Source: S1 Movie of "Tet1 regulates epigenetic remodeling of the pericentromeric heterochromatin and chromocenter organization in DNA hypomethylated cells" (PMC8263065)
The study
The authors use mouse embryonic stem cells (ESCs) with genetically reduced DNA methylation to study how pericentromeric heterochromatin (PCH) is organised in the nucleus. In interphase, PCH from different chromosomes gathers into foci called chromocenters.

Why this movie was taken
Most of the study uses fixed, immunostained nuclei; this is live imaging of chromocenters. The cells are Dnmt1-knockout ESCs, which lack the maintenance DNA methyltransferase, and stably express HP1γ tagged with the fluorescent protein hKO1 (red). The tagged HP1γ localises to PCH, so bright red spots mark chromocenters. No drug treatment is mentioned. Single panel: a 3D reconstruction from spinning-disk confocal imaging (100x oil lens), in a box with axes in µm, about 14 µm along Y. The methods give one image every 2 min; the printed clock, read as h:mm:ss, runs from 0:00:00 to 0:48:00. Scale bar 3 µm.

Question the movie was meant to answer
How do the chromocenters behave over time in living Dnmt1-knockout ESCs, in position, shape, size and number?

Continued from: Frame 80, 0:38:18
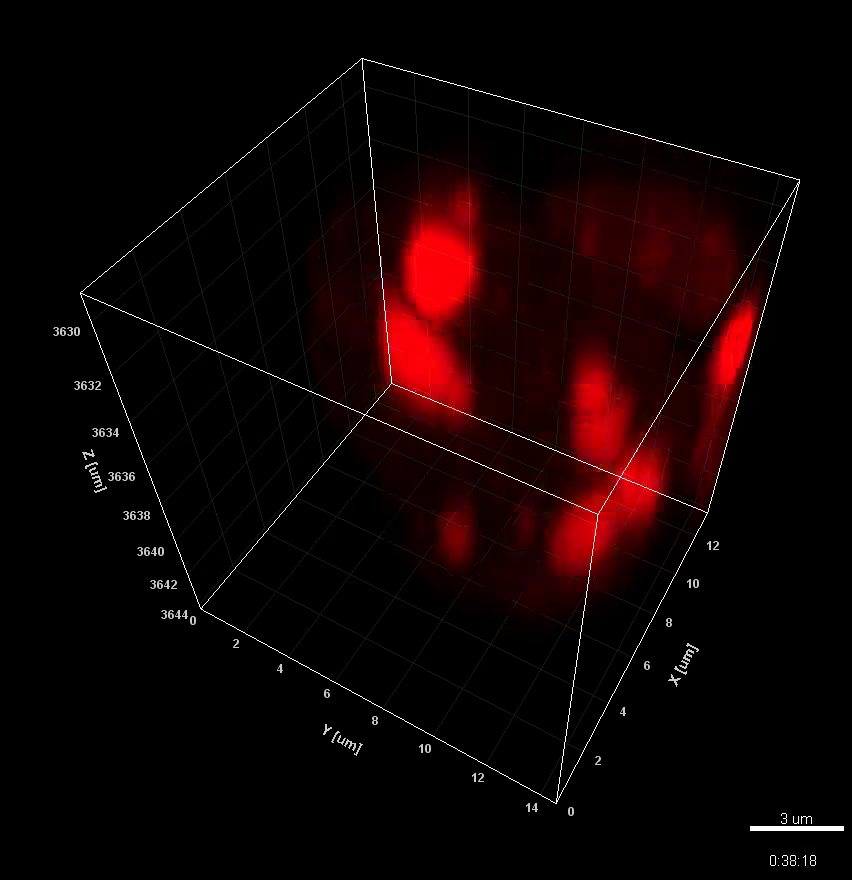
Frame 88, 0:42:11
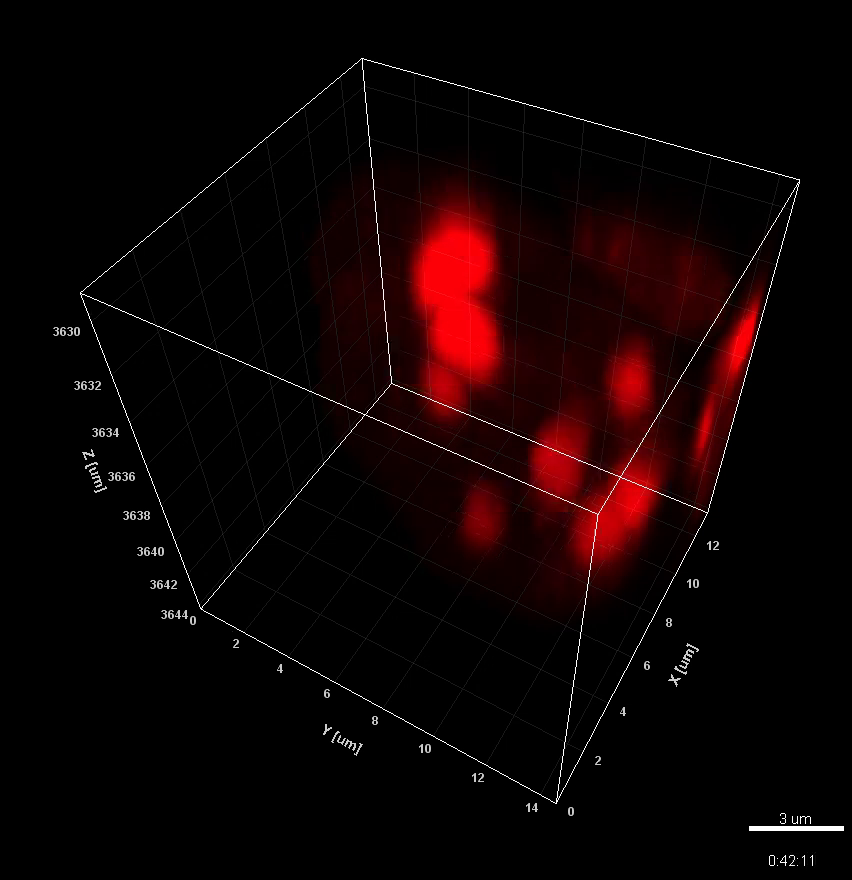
The chromocenters part and regroup over two successive images, at about 0:40:15 and 0:42:11, and the latest candidate merger fails. The elongated body made when the brighter chain focus met the tapered one opens into two rounded HP1γ foci by the first of them. By 0:42:11 they lie about 3.5 µm apart in this view, so their satellite arrays had touched or overlapped without coalescing. The formerly tapered body leaves as one rounded focus: its own two members show no sign of reopening at this new angle, which favours a lasting union between them.

Meanwhile the left-hand chain focus closes on the large peripheral focus, but a notch still separates them. The dim chain focus reappears on its other side, so it too had been hidden rather than absorbed. The left-hand focus moves opposite to one of the separating foci, again favouring a nuclear turn, which seems to quicken to roughly 25° in the second step; some independent chromatin movement is possible. That turn could also explain the lost small satellite and faint focus, and the long body's shorter, less constricted outline. About seven bodies remain, with no confirmed fission and only that one candidate fusion.

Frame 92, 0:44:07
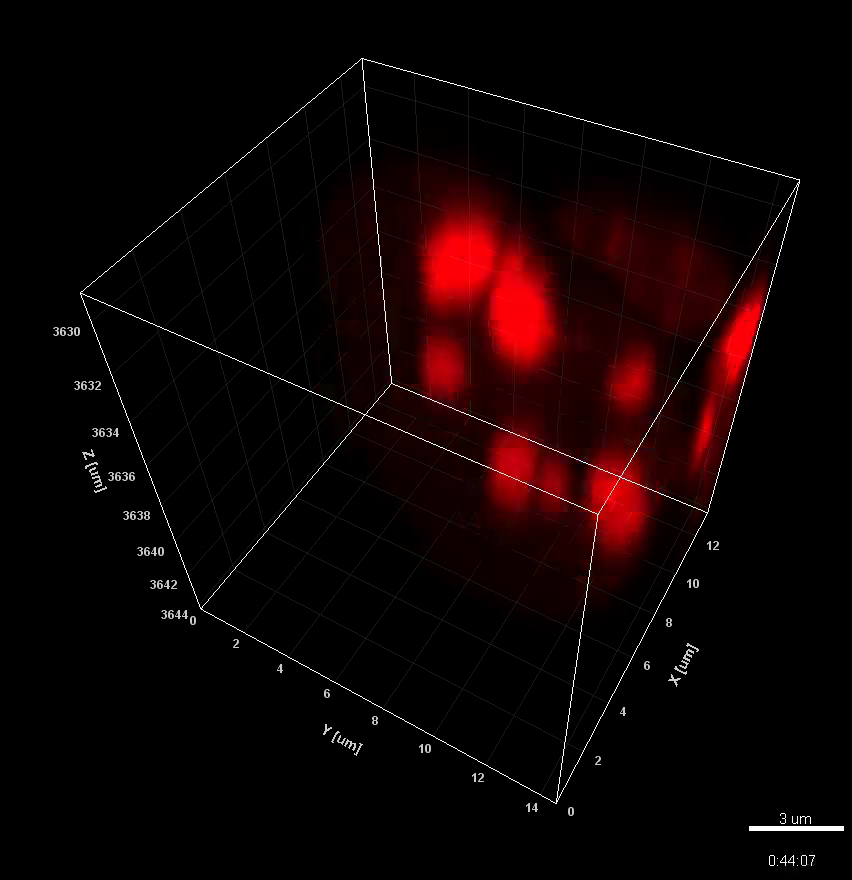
The nucleus probably makes its largest turn so far, roughly 35° between the images at 0:42:11 and 0:44:07, and its chromocenters again change neighbours without a confirmed merger or split. The left-hand chain focus swings almost 2 µm to the other side of the large peripheral focus, replacing their notched contact with a narrow gap. The chain's dim focus also moves clear of it, so neither contact had become a fusion. Meanwhile, the chromocenter nearer the long body, from the pair that parted last time, moves about 1.2 µm the opposite way, as expected if it lies on the other side of a turning axis.

The dim focus beside the long body has probably swung more than 2.5 µm past it to become the small new neighbour: a turning solid nucleus would bring it to within about 1 µm of that spot. So large a jump between images still leaves its identity a little uncertain. The long body reverses its tilt and looks more compact; foreshortening explains this as well as coalescence. A shoulder appears on the left-hand focus. The small satellite should have turned toward the opposite side of the large peripheral focus, so the shoulder more likely belongs to the left-hand focus. About seven bodies remain.

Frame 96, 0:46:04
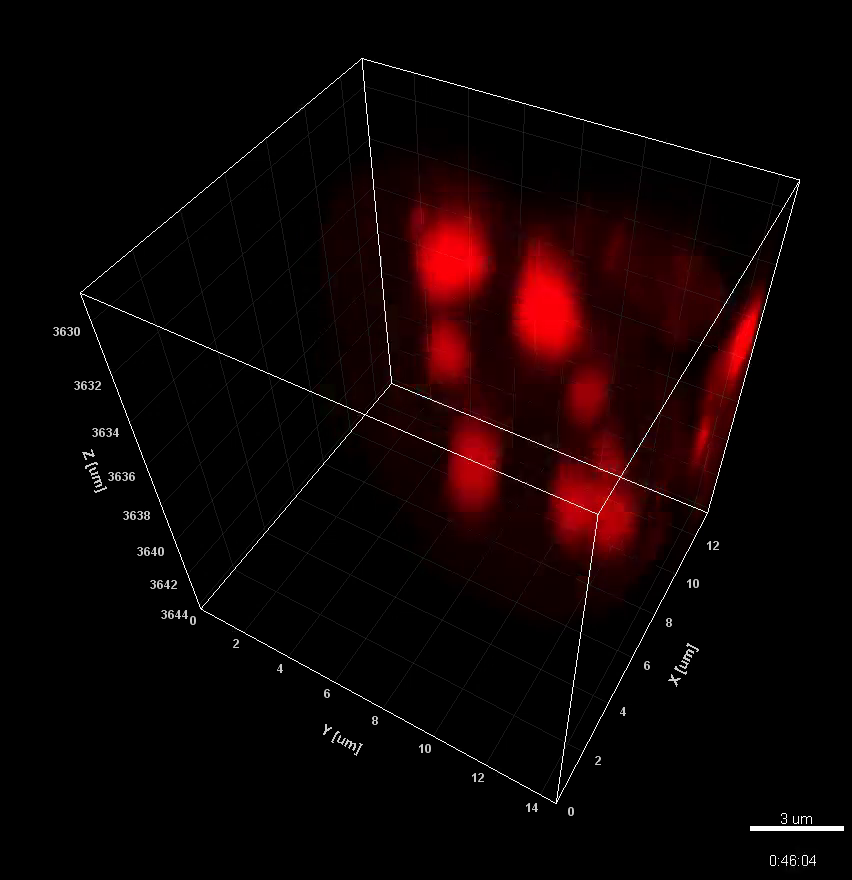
The nucleus probably turns again by 0:46:04, by about 15-25° in the same sense, opening several chromocenter contacts. The left-hand chain focus moves almost 1 µm away from the large peripheral focus, leaving a wide dark gap, so their satellite arrays were not fused. The isolated focus below it and the oval near the long body move about 1.1-1.5 µm the opposite way, again suggesting opposite sides of a turning axis.

The long body broadens into two side-by-side lobes. Its two members have probably stayed distinct, so its earlier compactness was foreshortening rather than coalescence, although the oval's small neighbour may supply one lobe. That neighbour has otherwise vanished, unless it is the faint focus now above the long body. Another faint focus appears outside the large peripheral one, on the side to which the turn should carry the small satellite, and is probably that satellite. The shoulder on the left-hand focus travels with it and probably belongs to it. The oval, once the tapered pair, still has a single peak. About eight bodies are resolvable, without a confirmed split.

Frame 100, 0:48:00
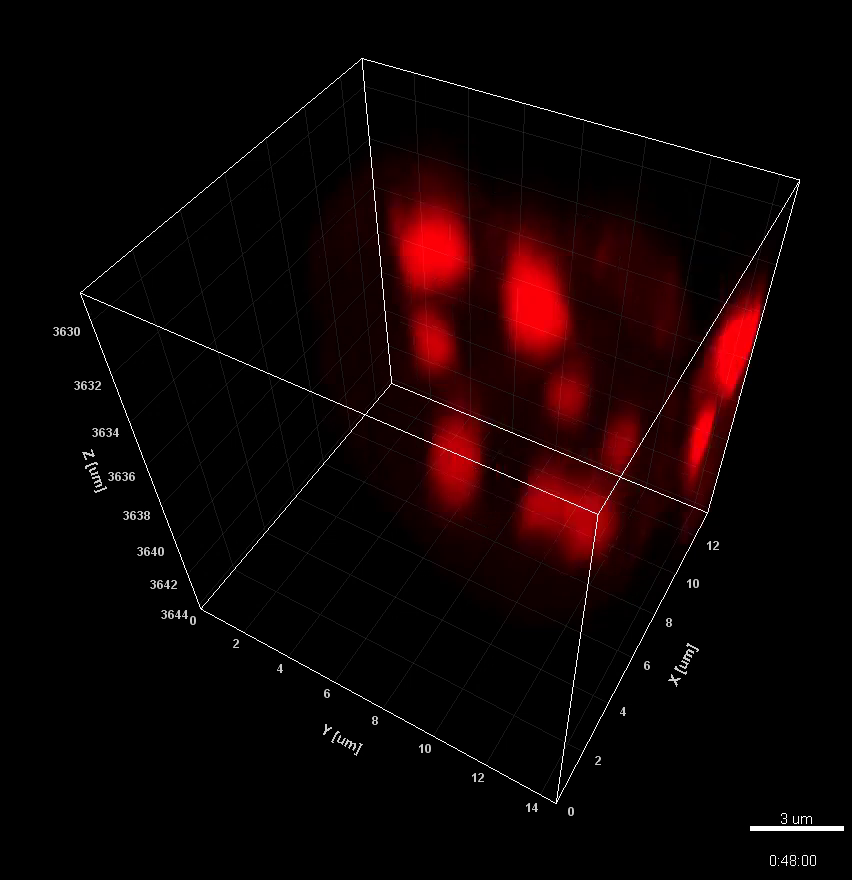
The chromocenters end the movie by drifting together, keeping their arrangement. Between the last two images, at 0:46:04 and 0:48:00, most shift about 0.4-1 µm in the same direction. The neighbouring nucleus also moves further into the box, so movement of the cells, or stage drift, probably carries them. The faint focus above the long body moves the other way and stands clear as a distinct chromocenter, suggesting a small turn or local movement as well. The long body keeps two lobes, supporting attachment without coalescence, and the left-hand chain focus stays separated from the large peripheral focus. The faint satellite is now only a shoulder on that large focus.

Over 48 minutes, the chromocenters seemed to change neighbours repeatedly, mostly because the nucleus turned as nearly one solid body, by perhaps three-quarters of a turn in one overall sense. The bright, unequal HP1γ bodies persisted without DNMT1. About eight are resolvable now against ten initially, largely a matter of hidden or overlapping foci. No fission is secure. One fusion is probable: the former lobed pair never reopened, although a rigid turn should have separated its members in view.

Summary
In this Dnmt1-knockout ES cell, pericentromeric satellite arrays from several chromosomes gather into chromocenters that bind HP1γ. In other work, HP1 binds H3K9me3; how far it holds such arrays together is debated, since foci in mouse fibroblasts keep their size and compaction without it (PMC7163299). Here HP1γ stays concentrated for 48 minutes without DNMT1.

The movie starts with about ten foci. Between images they shift by up to 1-2 µm, often in opposite directions on different sides. One solid turning body reproduces the paths of ten tracked foci to within about 0.3 µm, so nuclear rotation carries most of this motion. The nucleus turns mainly in one sense, by perhaps three-quarters of a turn in all, fastest after about 0:40. Local movements of a few tenths of a micrometre could be hidden in that fit.

Most apparent mergers are alignments. The abutting pair near the nuclear edge looks like one oval at 0:08:15 but two-lobed at 0:28:07. Two chain foci form one body at 0:28:07, while lying some 5-6 µm apart, mostly in depth, and are apart by 0:34:25. A pair joined at 0:38:18 has separated by 0:42:11. The lobed pair is the exception: its members touch by 0:08:15, lose their dividing line by about 0:16, form a compact body by 0:34:25 and never reopen.

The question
The movie answers it partly. Position: chromocenters change neighbours in view over micrometres (compare 0:00:00, 0:08:15, 0:42:11 and 0:48:00), but their true arrangement is mostly kept while the nucleus turns. Shape: they appear round, lobed or elongated, as at 0:28:07, though viewing angle and axial blur contribute. Size: they remain unequal, and no lasting growth or shrinkage is secure. Number: resolved bodies go from about ten to seven, then eight, mostly through overlap; at most one probable fusion and no secure fission are seen. With one cell and no methylated control, the movie cannot show what methylation loss changes.

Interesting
1. The nucleus seems to rotate steadily in one sense at an uneven rate, from almost nothing to about 35° between images, perhaps through cytoskeletal pulling on its envelope. I am confident of the turning, but less so of its angle or cause. The stillness between shifts is only each image being held for about two minutes. Faster imaging with a lamina marker would measure rotation; disrupting actin, microtubules or LINC complexes would test its source.

2. One pair seems really to draw together while the rest of the nucleus keeps its spacing. The lobed pair starts more than 2.5 µm apart in view, and rigid turning should have shown its members about 2 µm or more apart from about 0:30 to 0:40, yet only one peak is seen. The edge pair, by contrast, stays two-lobed. Confidence in a lasting union is moderate, because saturation hides the moment of merging. Rotation-corrected 3D tracking with satellite-DNA labels would test it.

3. HP1γ signal seems to shift between foci: the long body dims after 0:28:07 while the left-hand chain focus brightens. Most foci brighten or dim with their estimated depth as the nucleus turns, so optics or rendering, rather than redistribution of HP1γ, probably explains this. Normalising to labelled satellite DNA and measuring FRAP (recovery after photobleaching) would settle it.

